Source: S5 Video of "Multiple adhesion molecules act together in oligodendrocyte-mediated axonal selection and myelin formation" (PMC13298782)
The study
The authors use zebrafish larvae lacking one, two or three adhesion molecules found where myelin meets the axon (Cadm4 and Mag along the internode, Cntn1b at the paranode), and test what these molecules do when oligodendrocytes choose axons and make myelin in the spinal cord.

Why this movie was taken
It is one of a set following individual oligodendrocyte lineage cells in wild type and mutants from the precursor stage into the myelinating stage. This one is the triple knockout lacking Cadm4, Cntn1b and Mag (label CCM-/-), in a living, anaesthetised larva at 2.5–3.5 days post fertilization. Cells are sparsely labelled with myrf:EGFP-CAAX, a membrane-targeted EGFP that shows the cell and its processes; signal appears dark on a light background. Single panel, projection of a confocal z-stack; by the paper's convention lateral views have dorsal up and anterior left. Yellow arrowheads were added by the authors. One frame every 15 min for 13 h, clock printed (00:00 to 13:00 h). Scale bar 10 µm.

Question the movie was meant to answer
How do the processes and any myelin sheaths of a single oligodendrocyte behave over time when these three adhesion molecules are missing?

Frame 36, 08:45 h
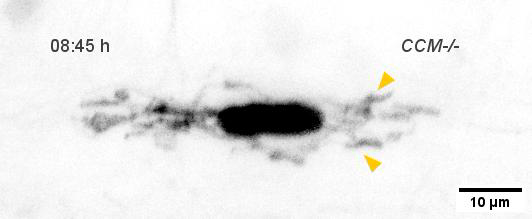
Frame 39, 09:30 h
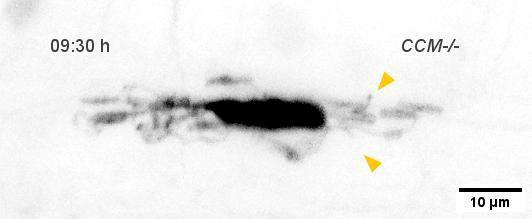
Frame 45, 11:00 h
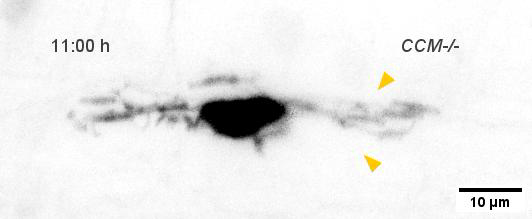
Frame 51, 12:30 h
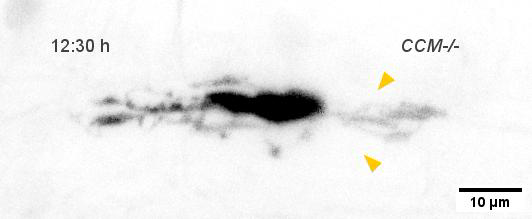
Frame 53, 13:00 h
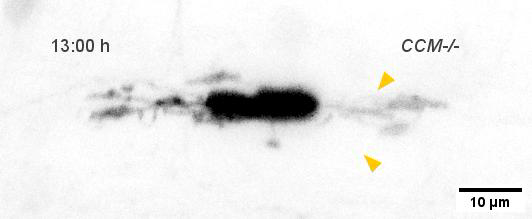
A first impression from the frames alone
Holding a contact is separated from lengthening it. Seen: from about 09:15 to 13:00 two anterior segments and one posterior segment stay at about 4–6 µm. The dorsal one reaches 11–12 µm, stalls and ends near 8 µm. According to the notes, several wild-type segments in the series reach about 15–20 µm by 13:00. Inference: other adhesion systems may suffice to start and hold contact, while Cadm4, Cntn1b and Mag help the edge advance along the axon. Slow differentiation, unsuitable target axons or segments that never wrapped could look the same.

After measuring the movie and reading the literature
Mutant sheaths stay short; already known
In one triple-mutant oligodendrocyte none of four measured sheath-like segments gained length over the last four hours and two shrank, but one had earlier lengthened quickly, some wild-type sheaths also stop, and poor sheath growth without such adhesion molecules has been published.

An oligodendrocyte first takes hold of an axon and then spreads a sheath along it. The first reader proposed that this triple-mutant cell can hold but not lengthen.

Evidence against that comes first. The dorsal segment lengthened at about 1.8-1.9 µm/h between 08:00 and 10:45 h, no slower than a growing wild-type sheath over the same frames, and then retreated. Two of the other three segments shrink during the stated window, so they do not simply hold. In wild type, 4 of 7 segments also fail to pass the growth test in that window. No test of cause can be run: the movies have no axon marker, no EM of this cell, no rescue and no later imaging.

What survives is narrower. From 09:15 to 13:00 h, 0 of 4 single segments in this one cell grow at both thresholds, against 3 of 7 in two wild-type cells; from 10:45 h it is 0 of 4 against 5 of 7. They end at about 3-9 µm, depending on threshold. A posterior bundle cannot be resolved into sheaths and grows at one threshold only. The segments were hand-picked and come from one cell, so this is a description and not a genotype effect. The other triple-mutant movie ends in cell death. One cntn1b-/-mag-/- segment does not grow; one of two cadm4-/-mag-/- segments does.

The population answer is in the source paper. Fig 2G appears to show this very cell. Fig 2F gives a median sheath length of 8.9 µm in the triple mutant and 22 µm in wild type, with no difference from cntn1b-/-mag-/-. The text says cntn1b-/-mag-/- sheaths begin similarly but extend more slowly. Triple mutants also start fewer sheaths and retract about half, so initiation and holding are impaired too.

The nearest earlier paper measured the growth defect directly: 1.1 µm/h in wild type and 0.38 µm/h in cntn1b-/-mag-/-, with sheaths still short at 10 dpf. Without Neurofascin B, sheaths start at a normal 4 µm and then grow slowly, fail to grow or shrink.

My reading: short sheaths that stall or retreat late are really there in this cell. That adhesion loss causes it is plausible from the published populations but untested here. A clean split between holding and lengthening is not shown. What is left as new is the time course of four segments in one cell, including one fast extension followed by retreat, which is too little to claim a role for Cadm4.

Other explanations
These can act together, so the figures are not exclusive.
1. Ordinary sheath-to-sheath or axon-to-axon variation, enough by itself for these four segments: 35%. For: 4 of 7 wild-type segments do not pass the growth test in the same window; axon subtypes set nascent growth in wild type (PMC7523326). Against: late growth is 5 of 7 in wild type and 0 of 4 here, and the published length distribution is shifted down.
2. Partial retraction of failing sheaths as a contributor: 50%, raised after a check. For: 2 of 4 shrink over frames 38-53 and the dorsal one from frame 44; 56.5% of triple-mutant cells die in the imaging window. Against: the cell is intact at 13:00, and one wild-type sheath also shrinks.
3. Delayed differentiation: 10%. Against: cntn1b-/-mag-/- sheaths are still about 10 µm at 10 dpf. Not tested for this cell.
4. Profiles that never wrapped: cannot tell; membrane label only. SEM at 8 dpf shows about half the mutant sheaths uncompacted, but not in this cell.
5. Projection or threshold artefact for the whole effect: 5-10%. It affects dorsal end length and wild-type maxima.

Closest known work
Nearest: PMC6805957 (opened), Djannatian 2019. Sheath-by-sheath time-lapse at 3 dpf in zebrafish: 1.1 ± 0.33 µm/h wild type, 0.38 ± 0.29 cntn1b-/-mag-/-, 0.39 ± 0.17 caspr-/-mag-/-; sheaths still about 10 µm at 10 dpf. Same: formed sheaths lengthen poorly without paranodal plus internodal adhesion. Differs: Cadm4 present. Left as new: only the hour-by-hour course of four segments in one cell that also lacks Cadm4, with a fast extension followed by retreat in one of them.

PMC6912162 (opened), Klingseisen 2019: sheaths start at about 4 µm with or without Neurofascin B, then elongate more slowly, fail to elongate or shrink more often. Same: start and lengthening separated. Differs: another molecule of the paranodal complex.

PMC7523326 (opened), Nelson 2020: nascent growth and stabilization differ by axon subtype in wild type; supports rival 1.

PMC10198724 (not opened; abstract): repeated ensheathment with a low stabilization rate.

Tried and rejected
Fixed-band lengths were superseded by row-following, because background registration suggested vertical shifts up to 10 px, itself possibly a weak-texture error. They had led me to say that no growing sheath was measured in the mutant cell and that S6 right low was stable; both statements are withdrawn. Two S3 right-hand profiles touch neighbours and were unstable; the S4 upper-left sheath gave opposite slopes at the two thresholds; neither was counted. The S2 profile near 21 µm was rejected as two overlapping sheaths. A genotype statistic was not attempted: segments within one or two cells are not independent and were chosen by hand. Bootstrap intervals cover frame-to-frame scatter only, not choice of segment.

